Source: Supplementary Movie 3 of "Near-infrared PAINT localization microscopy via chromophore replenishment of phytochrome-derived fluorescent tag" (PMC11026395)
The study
The authors mutated the phytochrome-derived protein miRFP720 (C15S, named Rep-miRFP) so that it no longer bonds covalently to its chromophore, biliverdin (BV), and test it as a tag for single-molecule super-resolution imaging in mammalian cells.

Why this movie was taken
It compares camera data before and after a computational background subtraction (SMALL-LABS) designed to separate fast-changing from slow-changing signal. The sample is most likely fixed COS-7 cells expressing Rep-miRFP-Sec61β (targeted to the endoplasmic reticulum) with 0.5 µM BV, under 640 nm inclined-sheet (HILO) illumination; the movie's own caption does not restate these details. Greyscale is near-infrared fluorescence. Two panels show the same field; following the caption order, left is taken as raw and right as background-subtracted (no labels in the frames). Single-molecule data were acquired at 5 Hz with 200 ms exposure; whether every frame is included, and the scale, are not given.

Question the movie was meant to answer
What signals are seen in the raw and processed image tracks, where are they, and how do they change over time?

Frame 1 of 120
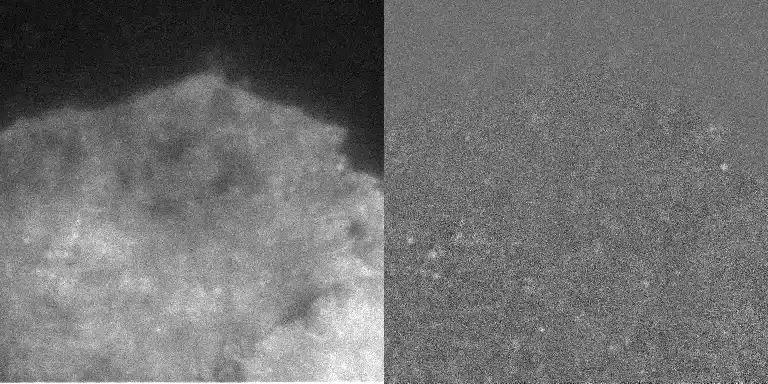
The cell, probably a fixed COS-7 cell, carries Rep-miRFP on Sec61β, a tail-anchored protein of the ER membrane. The tag is dark until biliverdin sits in its pocket, where the rigid protein makes the chromophore fluoresce in the near infrared; free biliverdin in solution barely emits. Without the cysteine at position 15, biliverdin is held noncovalently, so a bleached chromophore could in principle leave and a fresh one from the bath take its place. The recording probes whether single tags can be told apart, by rapid changes in emission, from a much larger steady glow.

That glow fills the cell to its irregular margin, with near-darkness outside. Much of it is probably not ER-bound tag: no tubules or sheets are resolved, whereas in one of the study's other movies the tag first outlines an ER-like network, which fades as single emitters emerge. In another, biliverdin lights permeabilised HeLa cells nonspecifically, so biliverdin stuck to other cell components is a likely source here, with autofluorescence and out-of-focus tags adding to it. A dim, mottled area below the upper margin may be the nucleus; the brighter, sharp-edged region at the lower right may be thicker cytoplasm or an overlapping cell. With slow signal subtracted, a few compact spots remain, including one near the right-hand margin and a loose group in the left interior. They are candidate single molecules, but one frame cannot separate new binding from blinking; the coarser grain over the cell is mostly photon noise.

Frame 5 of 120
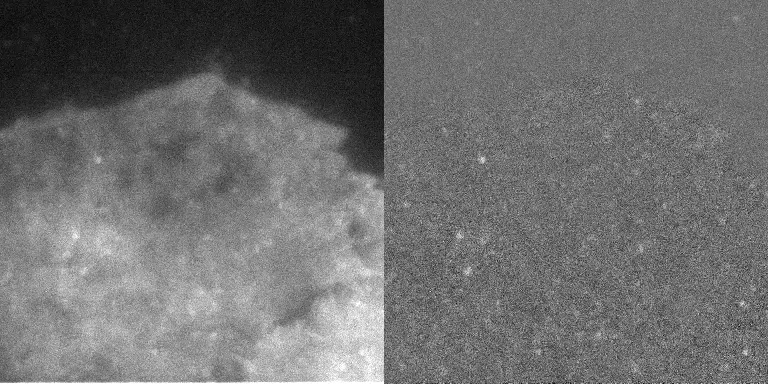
Individual Rep-miRFP tags are now probably switching between emitting and dark states while the larger glow continues. The spot near the right margin is gone by the next frame, and one low in the central cytoplasm shines for a single frame. Another toward the lower left lasts two, while two in the left interior hold their places for three and four frames and are still lit. A new one lights in the upper left cytoplasm. If no frames were skipped, these bursts last about 0.2 to 0.8 s or more. The brighter ones also show in the raw data, so subtraction did not create them. Their fixed positions suit immobilised ER protein.

Emission could start with biliverdin binding or recovery from a dark state, and end with bleaching, blinking or unbinding; these frames cannot distinguish them. A faint spot outside the cell appears, fades and returns at one place, perhaps biliverdin on glass or debris, so not every flash need be a Sec61β tag. The steady glow barely changes. If it is mostly nonspecific biliverdin, that shows only that its source bleaches slowly or is refilled from the bath, and says little about bleaching of the tags.

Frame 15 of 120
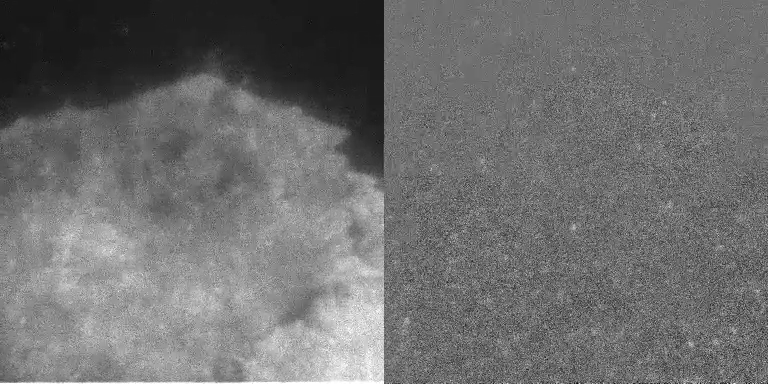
The Rep-miRFP tags probably keep turning over between emitting and dark states, with different molecules lit at different times. All three bright left-interior spots have gone by frame 7, ending two of the bursts described earlier. Frame 7 is sparse, but two strong single-frame bursts follow, one in the left interior at frame 9 and one at the edge of the bright lower right region at 11, both clear in the raw data. So few molecules are lit at once, yet switching does not stop. By frame 15 others have lit in the central cytoplasm and toward the lower right. One faint spot at frame 15 lies almost exactly where the tag in the upper left cytoplasm shone at 5. That could be the same tag recovering from a dark state, a fresh biliverdin entering it, or a close neighbour.

Another spot, just beyond the cell's upper margin, holds its place from frame 12 to 15, so it may not be ER-bound tag. Dim molecules may be undercounted here because video compression smooths these frames. The raw glow barely changes, consistent with few emitters switching against a much larger steady background.

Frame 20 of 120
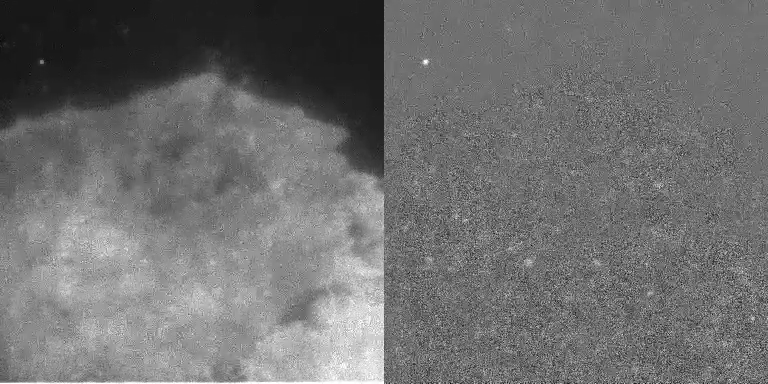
Individual Rep-miRFP tags probably keep switching in turn, each emitting briefly from a fixed place in the ER. One in the bright lower right region, faint at frame 15, flares at 16, strongly enough to show in the raw data, and is gone by 17. At frame 19 several light across the lower half of the cell: three hold their places at 20, where one has dimmed while the other two are as bright or slightly brighter, and two near the right margin have already gone. Such unlike changes in neighbouring molecules argue against a shared change in illumination. Another appears in the left interior at 20. Binding or dark-state recovery could start these bursts, and unbinding, blinking or bleaching could end them.

The strongest emitter lies outside the cell, switching on at 19 and still lit at 20. It outshines the cellular spots even after subtraction, so it may be biliverdin or stray tag on glass, or a small aggregate, rather than ER-bound Sec61β. The steady glow is essentially unchanged, so these switching events involve only a small fraction of the emission.

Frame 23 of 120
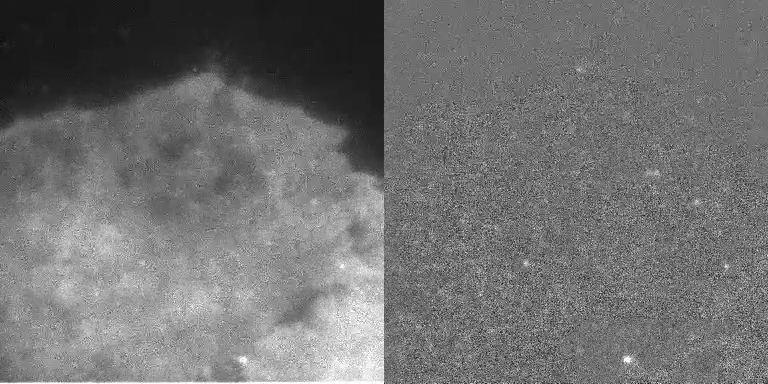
Rep-miRFP tags probably continue to switch independently, so bursts that began together now end at different times. Of the three lower-cell spots seen since frame 19, one is dark by 21 and another by 22. The third dims, then brightens at 23 within a few pixels of its earlier place: one tag fluctuating, renewed biliverdin binding, or a close neighbour.

A lower-left emitter lights for frames 21 and 22 only. Two in the upper right cytoplasm appear at 22 and persist; one looks elongated at 23, perhaps two neighbouring tags. Also at 23, a spot appears near the right margin, another at the cell's upper edge, and a very bright one low in the cell, beside the brighter region and clear in the raw data.

The strong emitter outside the cell has vanished by 21. Its abrupt loss makes the aggregate I suggested less likely, though does not exclude it. The steady glow hardly changes, so turnover still involves a small minority of the emission.

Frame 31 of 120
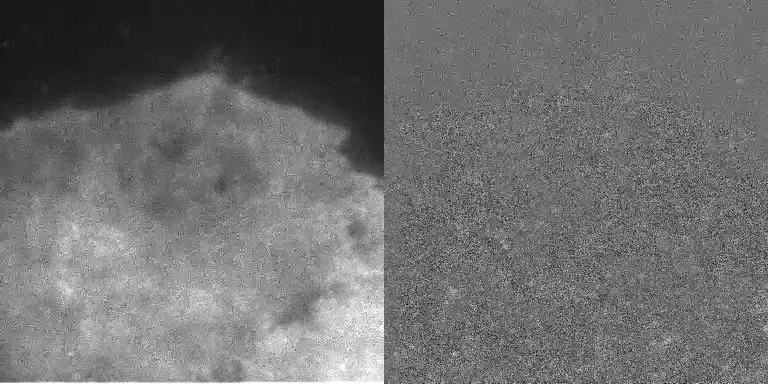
Rep-miRFP tags probably keep switching independently, and this interval shows a nearly complete change in which ones are lit. The very bright emitter low in the cell lasts through frame 24 and is dark by 25, the right-margin spot is gone by 25 and the left-interior spot by 26. The elongated upper right spot instead stays faintly lit in place through 27 and is dark by 28. The replacements lie mostly lower in the cell. One in the bright lower right region holds one place from 27 to 30, then fades to a faint smear at 31, while most others are briefer.

One site clearly re-emits: a low central spot at 27 is dark at 28 and 29 and returns, brighter, at 30. A gap of about 0.4 s fits blinking better than biliverdin exchange, since in related miRFPs incoming biliverdin goes on rearranging in the pocket for minutes (PMC8570541); a close neighbour remains possible.

By 31 only weak candidates remain, perhaps a chance lull or dim emitters lost to compression. The steady glow is nearly unchanged, but it may come largely from nonspecific biliverdin and so cannot show whether tags have bleached.

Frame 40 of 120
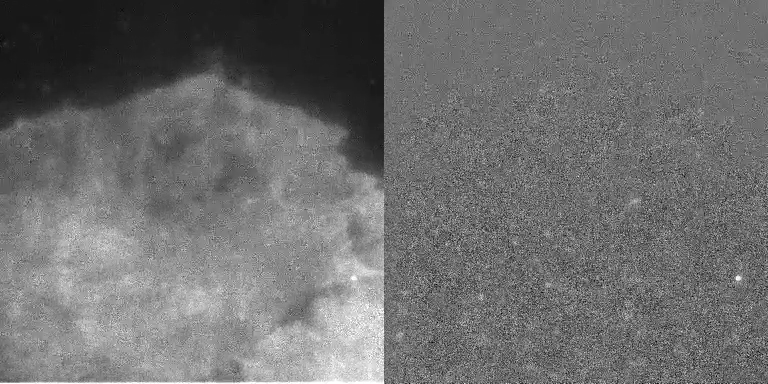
Rep-miRFP tags probably keep switching independently: new emitters appear already at frame 32, so the weak signal at 31 was a brief lull, not exhaustion of usable molecules. A bright lower-left emitter holds its place from 32 to 36, about 1 s if no frames were skipped, and is dark by 37, while a fainter neighbour seen at 31 is nearly gone by 34. The strongest burst, low in the central cytoplasm, fills only frame 36, so the brightest tag need not be a long-lived one. After a sparse frame at 37, another tag beside the bright lower right region lights at 38 and doubles in brightness by 39, standing out even in the raw data. Two others are lit at 39 and 40.

Not every site looks fixed. Between 34 and 35, spots outside the cell and near its upper right edge go dark and others light a short way off, while the lower-left one stays put, arguing against whole-sample drift. Loosely attached molecules could have moved, or neighbours may have lit in turn. The steady glow barely changes, so most emission still comes from a persistent background. Binding and blinking remain indistinguishable.

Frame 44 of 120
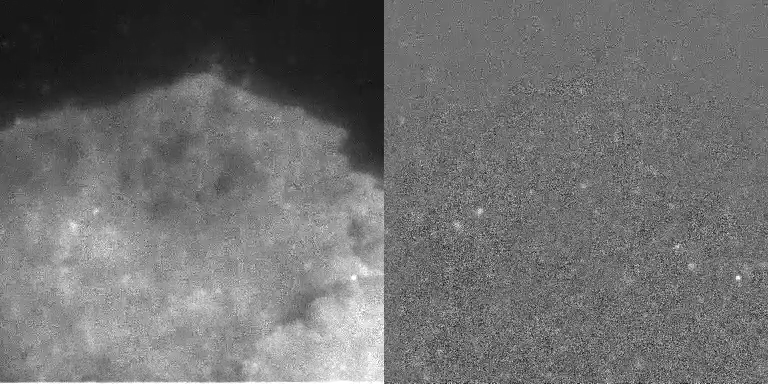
Most Rep-miRFP tags probably still emit in short, independent bursts, but one emitter now far outlasts most others. The bright spot beside the lower right region has stayed lit in one place since frame 38, about 1.4 s if no frames were skipped. It looks weaker at 44 after subtraction, yet its raw brightness is unchanged, so the molecule itself has probably not dimmed. A long-held biliverdin could explain this steady emission, but so could an aggregate.

Elsewhere, a flash at the cell's upper edge lasts only frame 41. The central tag from 40 is gone by 42, while one at the lower left is still lit at 42 and gone by 43. Two left-interior neighbours then change in opposite directions from 43 to 44, the brighter dimming while the fainter brightens, so a shared illumination or focus change is unlikely. A lower-right spot seen at 41 returns at 44 slightly displaced, fitting re-emission or a close neighbour. The steady glow is unchanged, and binding and blinking remain indistinguishable.

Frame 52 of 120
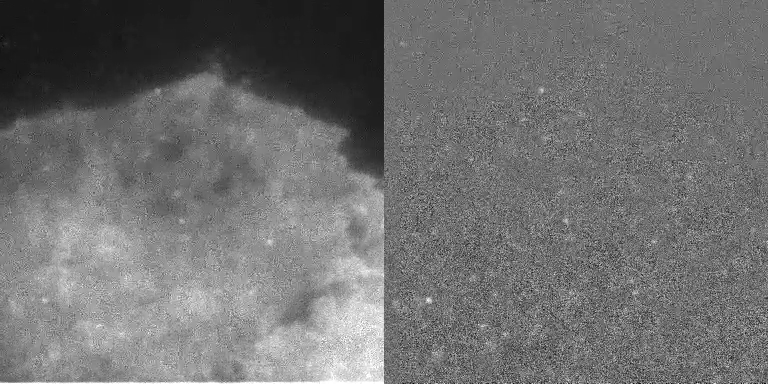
Rep-miRFP tags probably emit for widely varying times, as expected when each molecule's "on" state ends by chance. The long-lived emitter beside the lower right region is abruptly dark at frame 45, making an aggregate less likely, and the left-interior pair is dark too. By 46 two more long-lasting emitters are lighting, one at the cell's upper edge and one in the central cytoplasm. Both hold their places through 52, more than 1 s. Stable biliverdin occupancy with little blinking could explain them.

A lower-left site that shone from 32 to 36 lights again at 49, at exactly the same place after a gap of about 2.4 s, and is still on at 52. So close a match is unlikely by chance and suggests one tag recovering from a dark state or, less surely, taking up fresh biliverdin.

Others turn over faster. Another lower-left tag, well above that site, shines at 48 and 49 and is dark by 51. Three light together in the right central cytoplasm at 51; by 52 only one is clear, dimmer after subtraction yet still distinct in the raw data. The steady glow hardly changes, and what ends each burst remains unresolved.

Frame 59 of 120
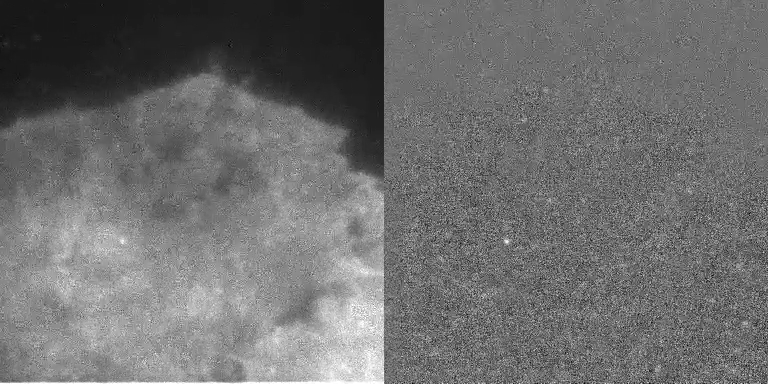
Rep-miRFP tags probably keep ending their bursts independently, so the two long-lived emitters lit since about frame 46 do not go dark together. The tag at the cell's upper edge lasts through 54 and is gone by 55. The central one looks weaker at 56 and 57 and is dark by 58, so it emitted for about 2.4 s if no frames were skipped. Its raw brightness falls much less than its processed brightness before the end, so most of the apparent weakening probably comes from subtraction, and the final loss is abrupt, as when one chromophore bleaches, leaves or enters a dark state.

The lower-left site that returned at 49 stays lit through 53, is dark at 54 and 55, then re-emits at the same place, faintly at 56 and clearly at 57 and 58, before going dark again. This third episode strengthens the case for one tag. A gap of about 0.4 s fits recovery from a dark state better than rebinding, though an unresolved neighbour is possible. Short bursts appear nearby at 53 and 58. By 59 the strongest is a new left-interior emitter, clear in the raw data. The steady glow hardly changes, so most emission still comes from the persistent background.

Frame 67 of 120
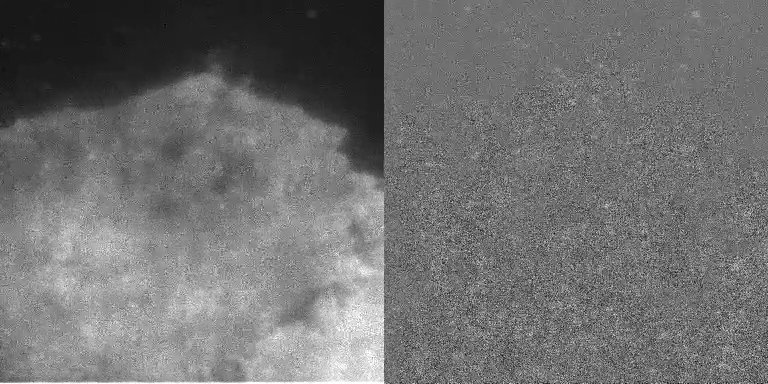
Rep-miRFP tags probably keep switching independently, so this interval again replaces nearly every emitter seen at its start. The bright left-interior tag stays lit in one place from frame 59 through 62, at nearly constant brightness, and is dark by 63: about 0.8 s if no frames were skipped, with an abrupt end that suits a single molecule. Three spots light together at 66, one clearly below that site and two farther left. They are probably different tags rather than re-emission, since fixed ER protein should not move that far, and all three are gone by 67.

In the right central cytoplasm, a tag faint at 63 brightens at the same place at 64 and is dark by 65; a burst beginning partway through an exposure could produce that step. By 67 the cell again shows only weak candidates.

Several emitters also light outside the cell: two at 62, another at 63 and 64, and one clear at 66 and 67. These are probably biliverdin or stray tag on glass, so single-molecule-like bursts alone do not identify Sec61β. The steady glow hardly changes.

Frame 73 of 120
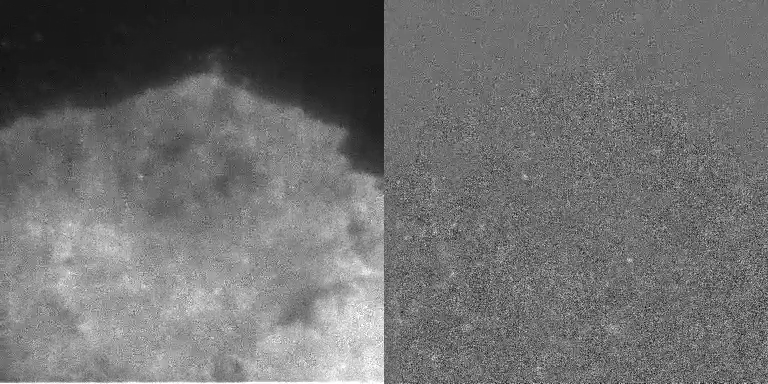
Rep-miRFP tags probably keep switching independently, and the lull at 67 ends as a new set lights by frame 69. The faint central tag from 67 holds its place at 68 and is dark by 69, when three brighter ones stand out in the central and lower cytoplasm. One stays put through 70, one is gone, and the third dims to a trace while another spot lights well to its left. Because the trace remains, this is more likely a second tag than movement of the first.

The two strongest bursts are single-frame flashes, in the left interior at 71 and the right cytoplasm at 72, both clear in the raw data. Brightness therefore need not track burst length: good focus or favourable chromophore orientation could make a brief emitter bright. Unbinding, blinking or bleaching could end them. An upper cytoplasm tag lasts 71 and 72; two different sites are lit at 73.

The emitter outside the cell is gone by 68. The steady glow hardly changes.

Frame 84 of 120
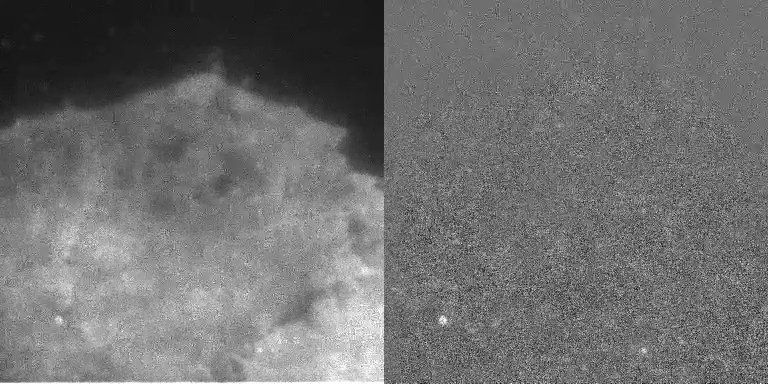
Rep-miRFP tags probably keep switching independently, with the few emitters of frame 75 giving way to much stronger bursts. One low in the central cytoplasm at 77, clear in the raw data, weakens at 78 and is dark by 79. By 80 several dimmer tags are lit across the lower cell, but most have faded by 82.

One site in the right cytoplasm behaves differently: weak at 79, 80 and 81, it more than doubles in brightness at 82 to become the brightest emitter, stays bright at 83 and is dark by 84, without moving. A burst that starts partway through one exposure does not explain a weak phase lasting three frames. Rapid blinking within exposures, a changing chromophore environment, or a second tag lighting within the same unresolved spot would fit better. By 84 two other sites are lit, the stronger at the lower left.

Emitters outside the cell also continue: a bright single-frame flash just beyond the upper left margin at 74, and a faint one fixed from 79 to 80. The steady glow changes little, so switching continues above a largely intact background; biliverdin exchange is possible but unproven.

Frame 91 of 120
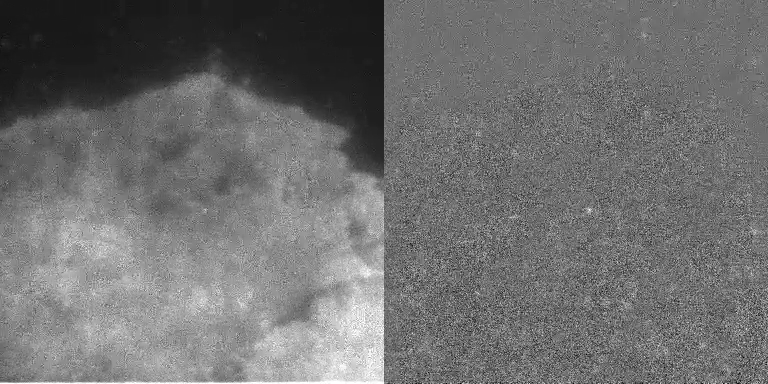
Rep-miRFP tags probably keep switching independently, now mostly as dim, short bursts. The bright lower-left emitter drops to about half its brightness at frame 85 and is not clear by 86, while a different site lights in the lower right at 85. A tag in the upper left cytoplasm holds its place from 85 to 87 and is gone by 89.

The strongest new burst, in the lower central cytoplasm at 86, shows in the raw data and is dark by 87. A weaker spot at 89 lies slightly below it, more likely a neighbouring tag than the same one. By contrast, a faint central site at 87 and 88 is not evident at 89 but glows at the same place at 90, which suits dark-state recovery in one tag better than biliverdin binding afresh so soon.

By 91 a separate central emitter is clearest, and another lights outside the cell. The steady glow hardly changes, but since much of it may be nonspecific biliverdin it cannot show whether fewer tags remain usable; the dimmer bursts may simply be chance.

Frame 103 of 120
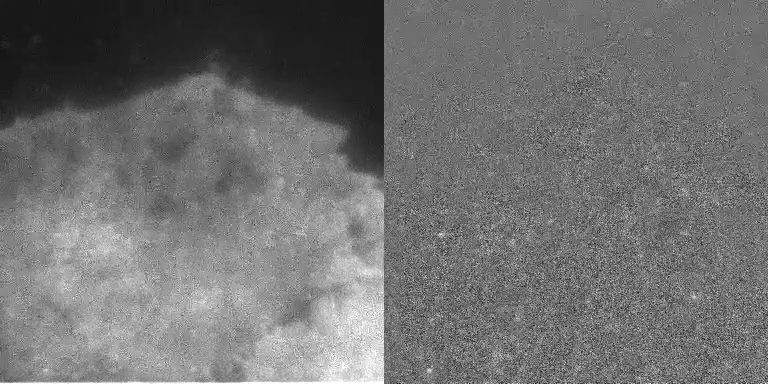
The Rep-miRFP tags probably keep switching independently, and strong bursts return after the dim spell around frame 91, so usable molecules had not run out. The central emitter is gone by 92, when a very bright one lights low in the lower right region; it is still lit at 93 and dark by 94. At 95 the brightest tag is in the right cytoplasm, clear in the raw data. It drops to a faint trace at 96 to 98, then brightens again at the same place at 99 and 100, which fits one tag blinking within a continuing occupancy.

Meanwhile a lower-left tag brightens in place from 92 to 97 and is dark by 99, about 1.4 s if no frames were skipped. Another to its right is lit at 95 and 96 only. A separate site near the cell's lower left switches on at 99 and is lit without a clear dark gap through 103, as expected from one long biliverdin occupancy. The strongest burst of these later frames, near the bottom of the cell, fills only frame 100.

The steady glow hardly changes, so the persistent background remains largely intact. Exchange and blinking cannot be told apart for most sites.

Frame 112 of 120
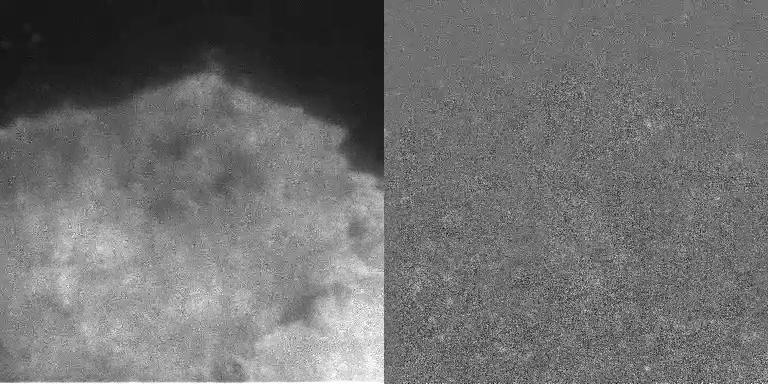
Rep-miRFP tags probably keep switching independently, with the lower-left cytoplasm now the most active part of the cell. The site there lit since frame 99 stays fixed through 106 and is dark by 108, so it emitted for about 1.6 s if no frames were skipped. Its undiminished brightness at 106, even in the raw data, suggests an abrupt end, as when one biliverdin bleaches, leaves or enters a dark state.

A neighbouring site lights at 107, is faint at 109, bright again at the same place at 110 and 111, and unclear at 112. A dip of one exposure fits blinking better than rebinding. A separate tag below it is lit only at 109. The strongest bursts come at 110: one beside that neighbouring site shines for a single frame, and one in the right cytoplasm, faint at 109, brightens in place and is dark by 111. Elsewhere, a tag near the right margin spans 105 and 106, and one in the lower central cytoplasm spans 106 and 107.

By 112 only weak candidates remain, in the upper right cytoplasm and near the bottom of the cell. The steady glow hardly changes, and the mechanism remains unresolved.

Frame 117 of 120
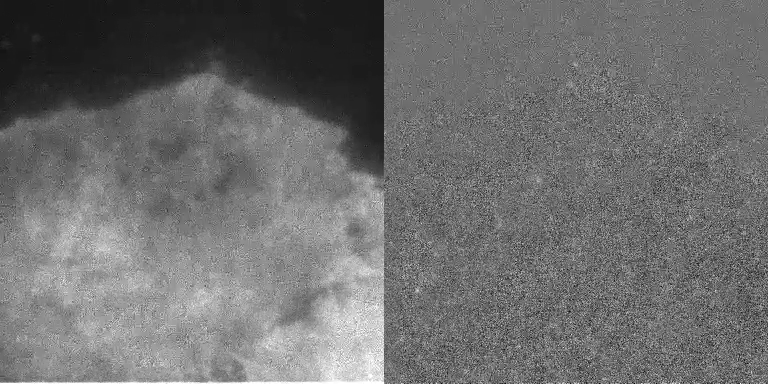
Rep-miRFP tags probably keep switching independently, but this is one of the quietest stretches of the recording, with a single strong burst. The upper right spot from 112 weakens at 113 and is gone by 114, while the one near the bottom is already dark at 113.

A central tag, faint at 114, becomes the brightest emitter at 115, clear in the raw data, then is dark by 116. A burst beginning late in one exposure and ending abruptly would fit. Above and to its left, another tag lights at 115 and holds its place through 117, as expected for immobilised ER protein. In the lower-left cytoplasm, a site faint at 116 brightens slightly in place at 117, so that area remains active.

Well outside the cell, an emitter lasts 113 and 114; another, just beyond the upper margin, spans 116 and 117. These again suggest nonspecific biliverdin or stray tag.

The lull could be chance or a shrinking pool of usable tags. The steady glow hardly changes but cannot decide between these, since it may come mostly from nonspecific biliverdin.

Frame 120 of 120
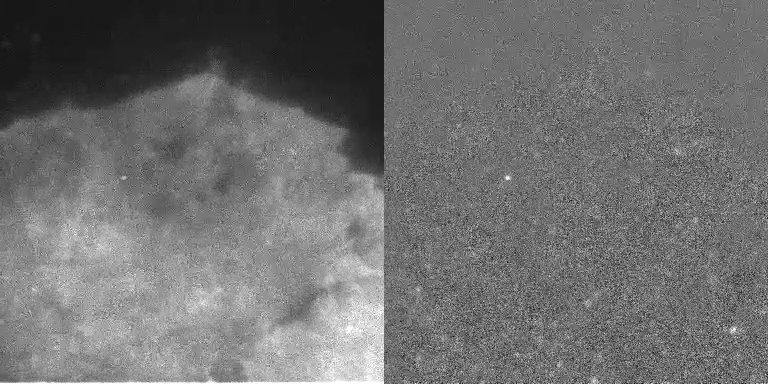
Rep-miRFP tags probably keep switching independently to the last frame, so usable emitters are not exhausted. The central tag lit since 115 is undiminished at 118 and gone by 119, an abrupt end after about 0.8 s, while the emitter beyond the upper margin persists through 118. Two lower-right bursts last only frame 118; the bright one at 120 lies clearly below them, probably a different tag. An upper-left tag spans 118 and 119.

The lower-left site lit at 117 is weak or dark at 118 but returns in place at 119 and 120. A gap of roughly one exposure fits blinking better than fresh binding, though a close neighbour remains possible. By 120 the strongest burst, in the left interior, also shows in the raw data, and with the bright lower-right one it ends the quiet spell.

Over about 24 s, if no frames were skipped, the steady glow stays within a few percent while brief emitters turn over. That is compatible with biliverdin exchange but does not prove it; varying biliverdin concentration or comparing the covalent parent would test it.

